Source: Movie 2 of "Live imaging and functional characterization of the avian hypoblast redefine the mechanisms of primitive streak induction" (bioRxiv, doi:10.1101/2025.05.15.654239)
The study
The authors film the hypoblast, the extra-embryonic cell layer covering the basal side of the epiblast, in cultured quail embryos, and use microsurgery and grafts to test its role when the primitive streak forms.

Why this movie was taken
It is a control for motion measurements made in embryos where both layers are fluorescent, in which epiblast signal could be mistaken for hypoblast signal. The hypoblast of a wild-type, non-fluorescent host was surgically replaced at 7 h after egg-laying by one from a 7 h H2b-GFP transgenic embryo, so only hypoblast nuclei are green. Left: H2b-GFP. Middle: the same image with a white grid, initially square, deformed according to particle image velocimetry (PIV). Right: PIV velocity vectors. The printed clock runs from 7 h to 12 h after laying (a related figure gives the start as 7.5 h, 30 min after grafting); 47 frames. Scale bar 1000 µm. The embryo's axes are not labelled in the frames.

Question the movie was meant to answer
How does the hypoblast layer itself move and change shape over this period, when no epiblast fluorescence can contribute to the measurement?

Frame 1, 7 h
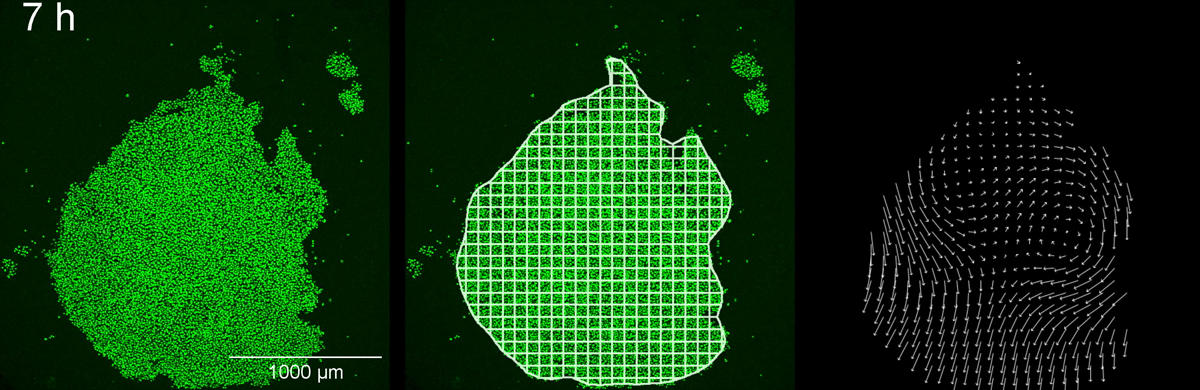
The hypoblast is a thin extra-embryonic sheet beneath the epiblast, the layer in which the primitive streak forms. In other work on chick, the hypoblast restricts where the streak forms by inhibiting Nodal signalling and expresses antagonists such as Cerberus [PMC1852305], and it moves away from the posterior as endoblast replaces it. Meanwhile the epiblast undergoes large rotational "polonaise" flows. Whether the hypoblast moves on its own or is carried by the epiblast is hard to judge when both layers glow. Here only the grafted donor hypoblast carries H2b-GFP, so each labelled nucleus belongs to that layer or its descendants, while the host epiblast is present but unseen.

At the start, the graft is a largely continuous, densely nucleated sheet nearly 2 mm across. That fits its age: the study reports separate hypoblast islands at laying but a sheet cohesive enough to lift in one piece from 7 h. Its ragged, notched edge, small gaps and detached islands of cells are therefore probably marks of surgery. The grid is still square, marking the reference from which deformation will be read. The sheet is already moving unevenly: velocities are low in the centre and high along the flanks and at one end, curving around the slow region. That end may be posterior, but the axes are unlabelled, and a single frame cannot show whether the cells drive this motion or are carried by it.

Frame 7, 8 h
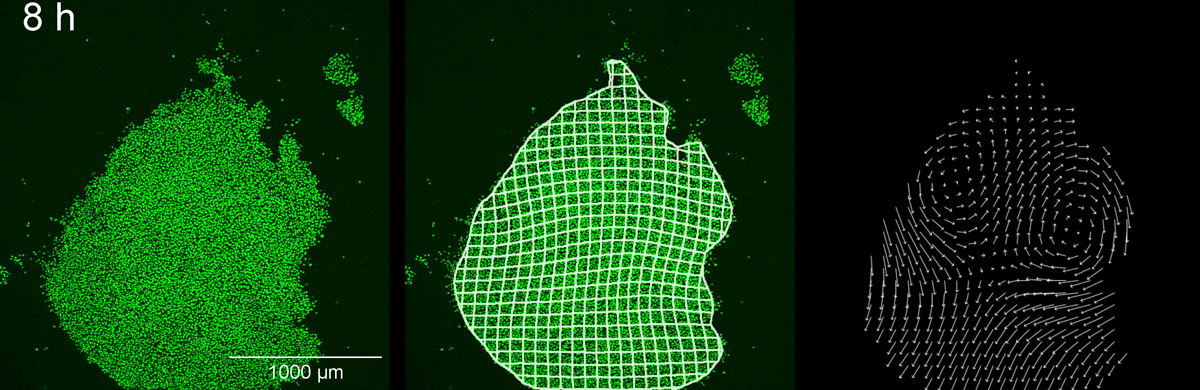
The hypoblast is now flowing as a connected sheet in two opposed swirls, one on each side of a midline stream. The slow central region of the first frame has resolved into this vortex pair. Grid lines bow away from the fast end in the middle of the sheet and sag toward it along the flanks. Below the swirls, tissue near the notched flank moves inward and that edge retracts slightly, while cells nearer the fast end continue past it. This looks like convergence across the axis with extension along it, supporting that end as posterior.

The lines bend smoothly without breaking, so neighbouring cells largely stay together. The opposite flank spreads outward slightly, with cells spilling past the tracked outline.

The swirls resemble epiblast polonaise flows, which in other work are driven by actomyosin tension at the embryo margin. With the epiblast unlabelled, its glow cannot explain them. The hypoblast is probably being dragged by the epiblast, but these frames do not exclude active movement.

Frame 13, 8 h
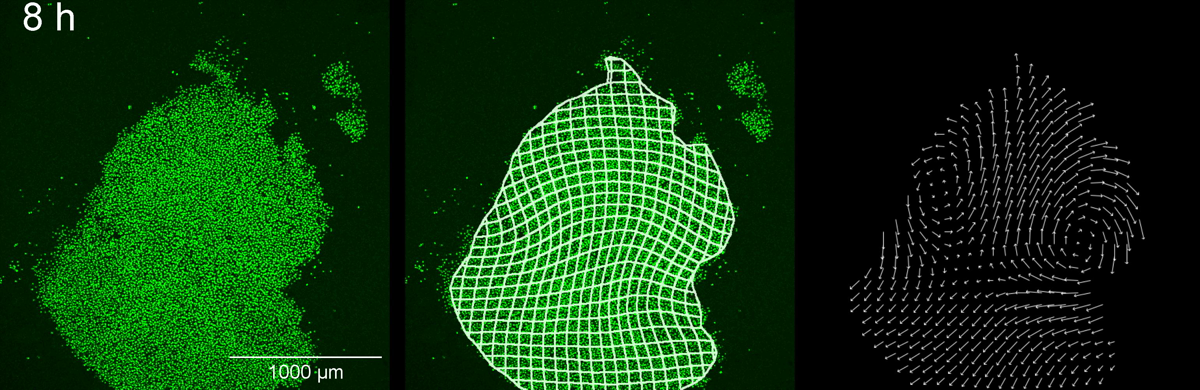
The paired swirls persist, rotating slightly less strongly than in the previous frame, while the midline stream between them speeds up from about 90 to 140 µm/h and the lower sheet slows. The hypoblast now shears into two domains. The midline stream away from the presumed posterior reaches the far tip, arching the grid more steeply. Below the swirls, cells move inward from the notched flank and then obliquely outward on the opposite side, so a waist deepens where the streams separate, narrowing by roughly 90 µm. This fits convergence and extension, though the inflow is lopsided and the lower sheet also shifts sideways as a body.

The detached islands beside the graft offer a useful clue. They drift about 75 µm in the return direction of the nearby swirl, although no labelled cells visibly connect them to the sheet. This favours both being carried by a shared substrate, probably the flowing host epiblast, although independent crawling remains possible.

The interior stays continuous, but more nuclei lie beyond the tracked outline at the waist and opposite flank. Edge cells are probably loosening, or following the grid imperfectly.

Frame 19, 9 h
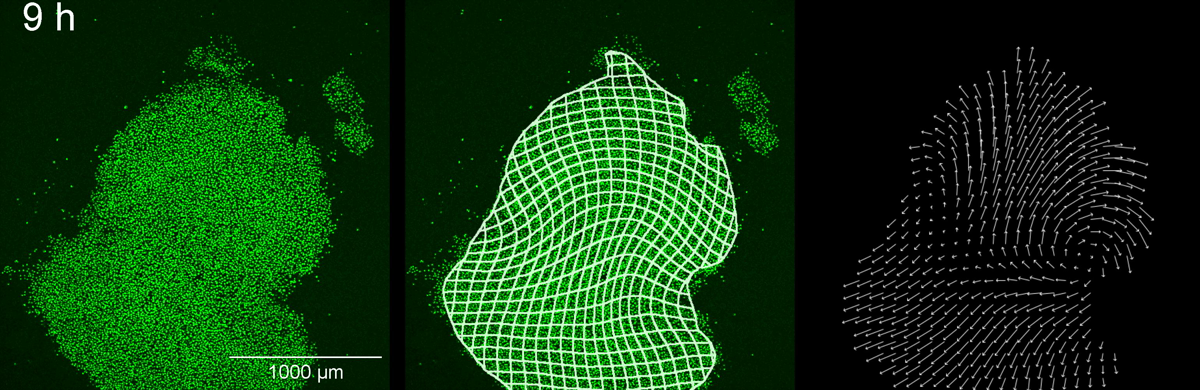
The hypoblast's flow is shifting from paired rotation alone toward rotation combined with drawing apart and spreading, and the labelled sheet's visible area now clearly grows, by about 6% in this interval. The swirl on the un-notched flank loses its closed loop as its centre moves to the sheet's edge, while the opposite swirl persists but moves out toward the notched waist. Cells of the far lobe now fan outward, and the lower lobe moves faster obliquely toward the un-notched side. Between them lies a nearly still zone, fed by inflow from the notch. This stretches the sheet along its axis, but the waist, which now indents both flanks, has stopped narrowing at about 1.45 mm.

Outward spreading added to rotation could displace the swirl centres this way. In the same study, a filter placed between the layers abolished the hypoblast's swirls but not its area expansion, so part of this spreading is probably the hypoblast's own; expansion of the whole blastoderm may add to it.

The detached islands drift on by roughly 75 µm in the return direction, and the small group beyond the far tip loosens. Continued island drift again favours carriage by the unseen epiblast. The grid still bends smoothly, so the sheet's interior deforms without tearing.

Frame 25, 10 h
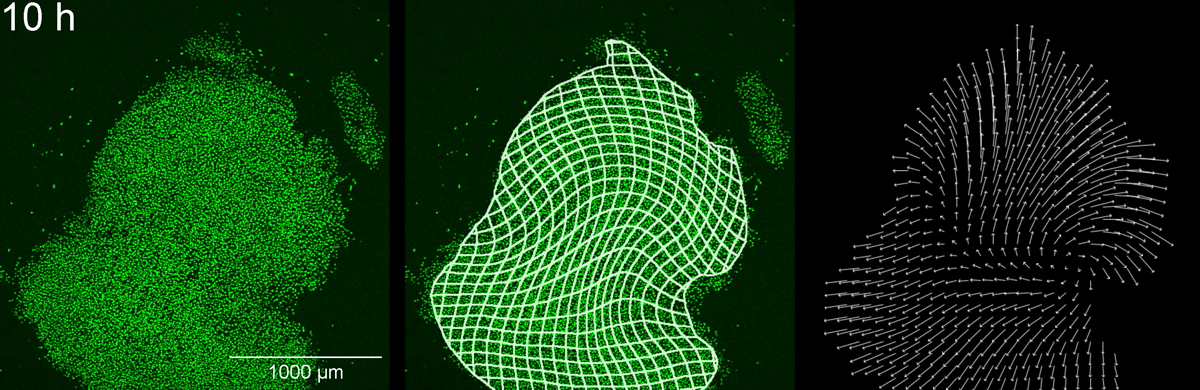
Area expansion now dominates the look of the hypoblast's flow, which spreads almost radially, although opposed rotation continues beneath it only slightly weaker than before. The last closed swirl, on the notched flank, opens into an outward fan, and the far lobe's edge there advances about 80 µm. Cells of the lower lobe's outer edge stream faster toward the un-notched side, and those by its notched edge now move away from the waist. A narrow slow zone persists between the lobes, with weaker inflow from the notch. The sheet keeps lengthening while convergence at the waist ceases; the waist even widens slightly.

Nuclei look more widely spaced and tracked squares in the far lobe enlarge, suggesting that the sheet thins as it expands faster than division adds cells, though focus could affect apparent density.

The two islands join into one elongated, looser group, displaced outward alongside the nearby lobe. Their shared displacement is consistent with a common, moving epiblast beneath both. Their loosening need not be: in the same study's filter experiment, hypoblast islands isolated from the epiblast also dispersed, though they hardly drifted. In other work, blastoderm edge cells crawling on the vitelline membrane expand the blastoderm and keep it under tension [PMC9490332], which may contribute here.

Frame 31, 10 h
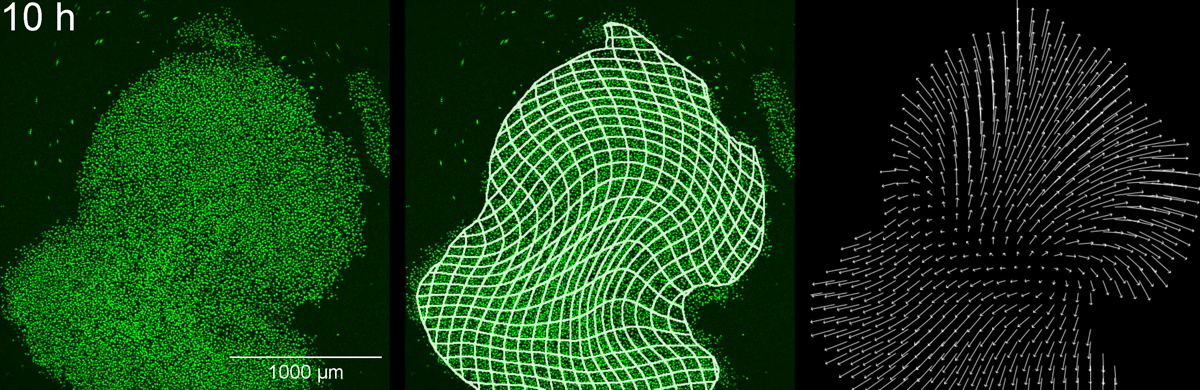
The hypoblast is now mainly expanding, and faster. The far lobe's tip and its notched-flank edge each advance roughly 110–125 µm in a little under 40 min, while the lower lobe moves about 65–95 µm the opposite way, so drift of the whole embryo cannot explain it. Inflow from the notch weakens further, and the slow zone between the lobes, now stretching in both directions, looks more like the centre of an outward fan than a site of convergence.

The slanted squares across the waist persist, drawn out along the axis rather than shrunk, so the sheet keeps its earlier shear as expansion is added. Tissue patches there and in the far lobe gain about 20–30% in area over this interval, and nuclei spread apart, consistent with continued thinning.

The detached group moves outward about as far as the neighbouring lobe edge, keeping their gap nearly constant, and begins to leave the field. This again favours a shared moving substrate, probably the epiblast. The expansion itself may be partly the hypoblast's own, since in the same study it persisted, though more modestly, without epiblast contact.

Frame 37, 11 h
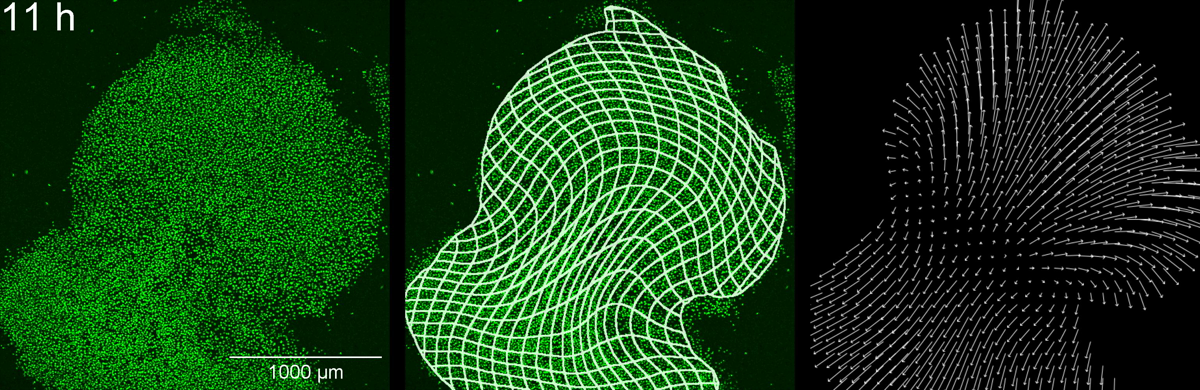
The hypoblast keeps expanding, with area growth near its fastest, but now more unevenly. The far lobe's edge on the notched flank advances about 140 µm in a little under 40 min and its tip about 105 µm, while the opposite flank moves only about half as far. Cells of the lower lobe stream obliquely away, and part of that lobe leaves the field. Inflow from the notch is now almost gone, so the slow zone has become mainly a point from which the two lobes separate.

Near that slow zone, small nucleus-poor patches become clearer while the grid crosses them smoothly. Separation is probably thinning the sheet or opening gaps there, although the smoothed PIV grid could hide small tears and focus may contribute. Stretch is indeed strongest here: tissue around the slow zone has more than doubled in area since 8 h and lengthened along the axis, more than the far lobe beyond it, while its slant preserves the earlier rotation.

The detached group again moves outward with the neighbouring lobe, favouring carriage by the unseen epiblast. The expansion probably combines the hypoblast's own spreading, which the same study found without epiblast contact, with motion passed on from the epiblast; the asymmetry could reflect uneven pull or graft placement.

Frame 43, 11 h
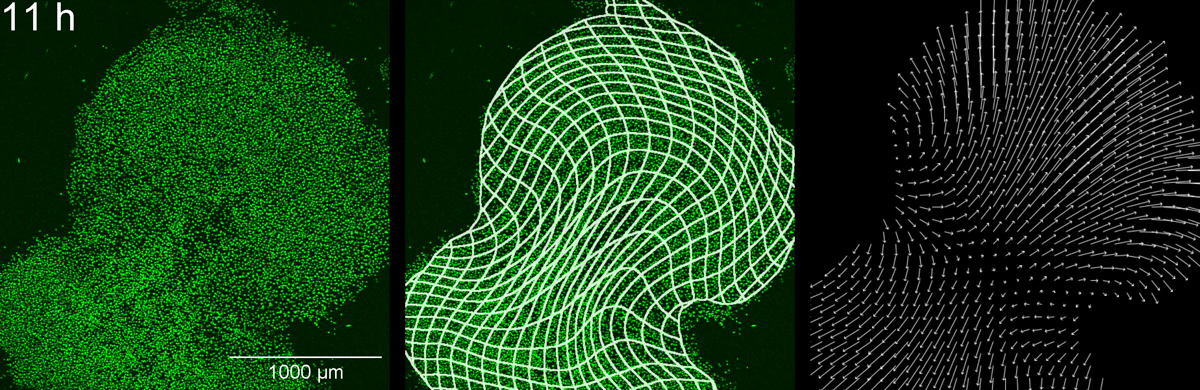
The hypoblast's expansion is slowing overall and becoming more one-sided: the far lobe keeps flowing out fast toward the notched flank, while the lower lobe slows. The lobe's edge on that flank moves roughly 140 µm in a little under 40 min and begins to leave the field, its tip advances about 105 µm, and the opposite flank moves only about 40 µm.

At both waist edges, vectors now turn inward across the axis, so convergence there is resuming. The slow zone becomes a saddle, with inflow from the flanks as the lobes separate along the axis. On the un-notched flank the vectors again curl around a still point at the edge, part of the opposed swirl, so rotation has persisted beneath the expansion. The waist has so far narrowed by at most about 20 µm.

The nucleus-poor patch beside the slow zone persists and broadens, favouring real thinning or gaps over a focus effect. Squares in the far lobe keep enlarging, while the old shear remains at the waist.

The detached cells drift outward with the lobe and almost all leave the field, still fitting carriage by the moving, unseen epiblast. Uneven pull from the epiblast or blastoderm could explain the asymmetry.

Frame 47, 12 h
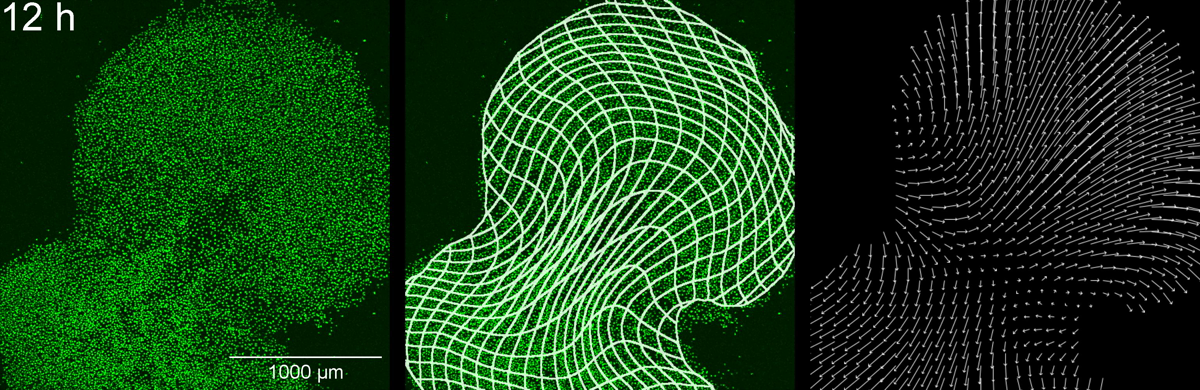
The hypoblast ends the movie still expanding lopsidedly, but more slowly as a whole, and converging again across its waist. In roughly 25 min the far lobe's outer corner on the notched flank advances about 90 µm, close to its earlier pace, while the opposite flank of the far lobe hardly moves. The two lobes keep parting from the slow zone as tissue enters it from both flanks, and the waist narrows by roughly 65 µm. This is convergence with extension along the presumed midline, the pattern expected if the hypoblast follows a streak forming in the epiblast, though the streak is unseen here.

The nucleus-poor patch beside that zone persists and enlarges as the far lobe draws away, consistent with stretch-induced thinning or small gaps. Scattered nuclei still fringe the tracked margin, but the interior grid bends without a visible break.

Because only the graft is labelled, the sequence of paired swirls, shear, spreading and renewed convergence belongs to the hypoblast itself and cannot be epiblast glow. This movie does not show its cause. In the same study, separating the layers with a filter abolished the swirls but left area expansion, so the rotation is probably carried by the epiblast while at least part of the spreading is the hypoblast's own.

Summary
The hypoblast behaves as a connected but deformable sheet beneath the epiblast. At 7 h the donor graft, the only labelled tissue, is already moving unevenly, slow in its centre and fast along its flanks and one end, presumably posterior. By 8 h its cells circulate in two opposed swirls beside a midline stream directed away from that end, while cells enter from the notched flank and a waist narrows. Around 9 h the swirls shift toward the edges and open, and area growth begins. By 10 h the far lobe fans outward and the lower lobe streams obliquely away. Expansion is fastest near 10.5–11 h, then slows and becomes lopsided toward the notched flank. Opposed rotation, strongest near 8 h, continues beneath it, and from late 11 h both flanks flow in again at a saddle between the lobes, narrowing the waist. The swirls resemble epiblast polonaise flows. This movie does not test their cause, but the same study's filter experiment does: without epiblast contact the hypoblast loses its swirls yet still expands. The rotation is therefore probably passive, and at least part of the spreading intrinsic.

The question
The movie answers the descriptive question clearly for this one graft. The hypoblast itself moves extensively: it counter-rotates (8 h), then elongates and spreads (10–12 h), its visible area growing from about 2.9 to at least 4.9 mm². Its initially square grid becomes arched, enlarged in the far lobe and drawn into long slanted bands around the waist, where patches gain up to about threefold in area; the lower lobe enlarges least. Because the host epiblast is non-fluorescent, its signal cannot have produced these vectors. The movie only partly answers how normal hypoblast moves: surgery left ragged edges, the axes are unlabelled, tissue leaves the field late, and smoothed PIV may miss small tears or rearrangements. It does not itself show whether hypoblast cells move actively or are carried, because the epiblast is unseen.

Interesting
1. Detached islands drift with the nearby sheet (7–8 h), merge and elongate (10 h), then move outward with the lobe (11 h). They probably share its moving substrate: on a filter, comparable islands dispersed but hardly drifted. Moderately sure; matched crawling is possible. Track islands and the epiblast directly beneath them in different colours, or block motility in the graft alone.

2. A nucleus-poor patch appears beside the slow zone and enlarges (11–12 h), where tissue stretches most. Separation of the lobes may thin or open the hypoblast locally, which could weaken its inhibitory signals to the epiblast. Fairly sure of the sparsity, unsure of gaps or consequences. Use a membrane label, optical sections and Cerberus staining.

3. The far lobe's deep edge notch (7 h) becomes shallow (10 h) and is nearly smooth by 12 h, with nuclei lying outside the tracked outline. Edge cells may be spreading to heal the sheet, or stretch may flatten the notch. Low confidence in the mechanism. Track individual edge cells and their protrusions, and cut standard notches.

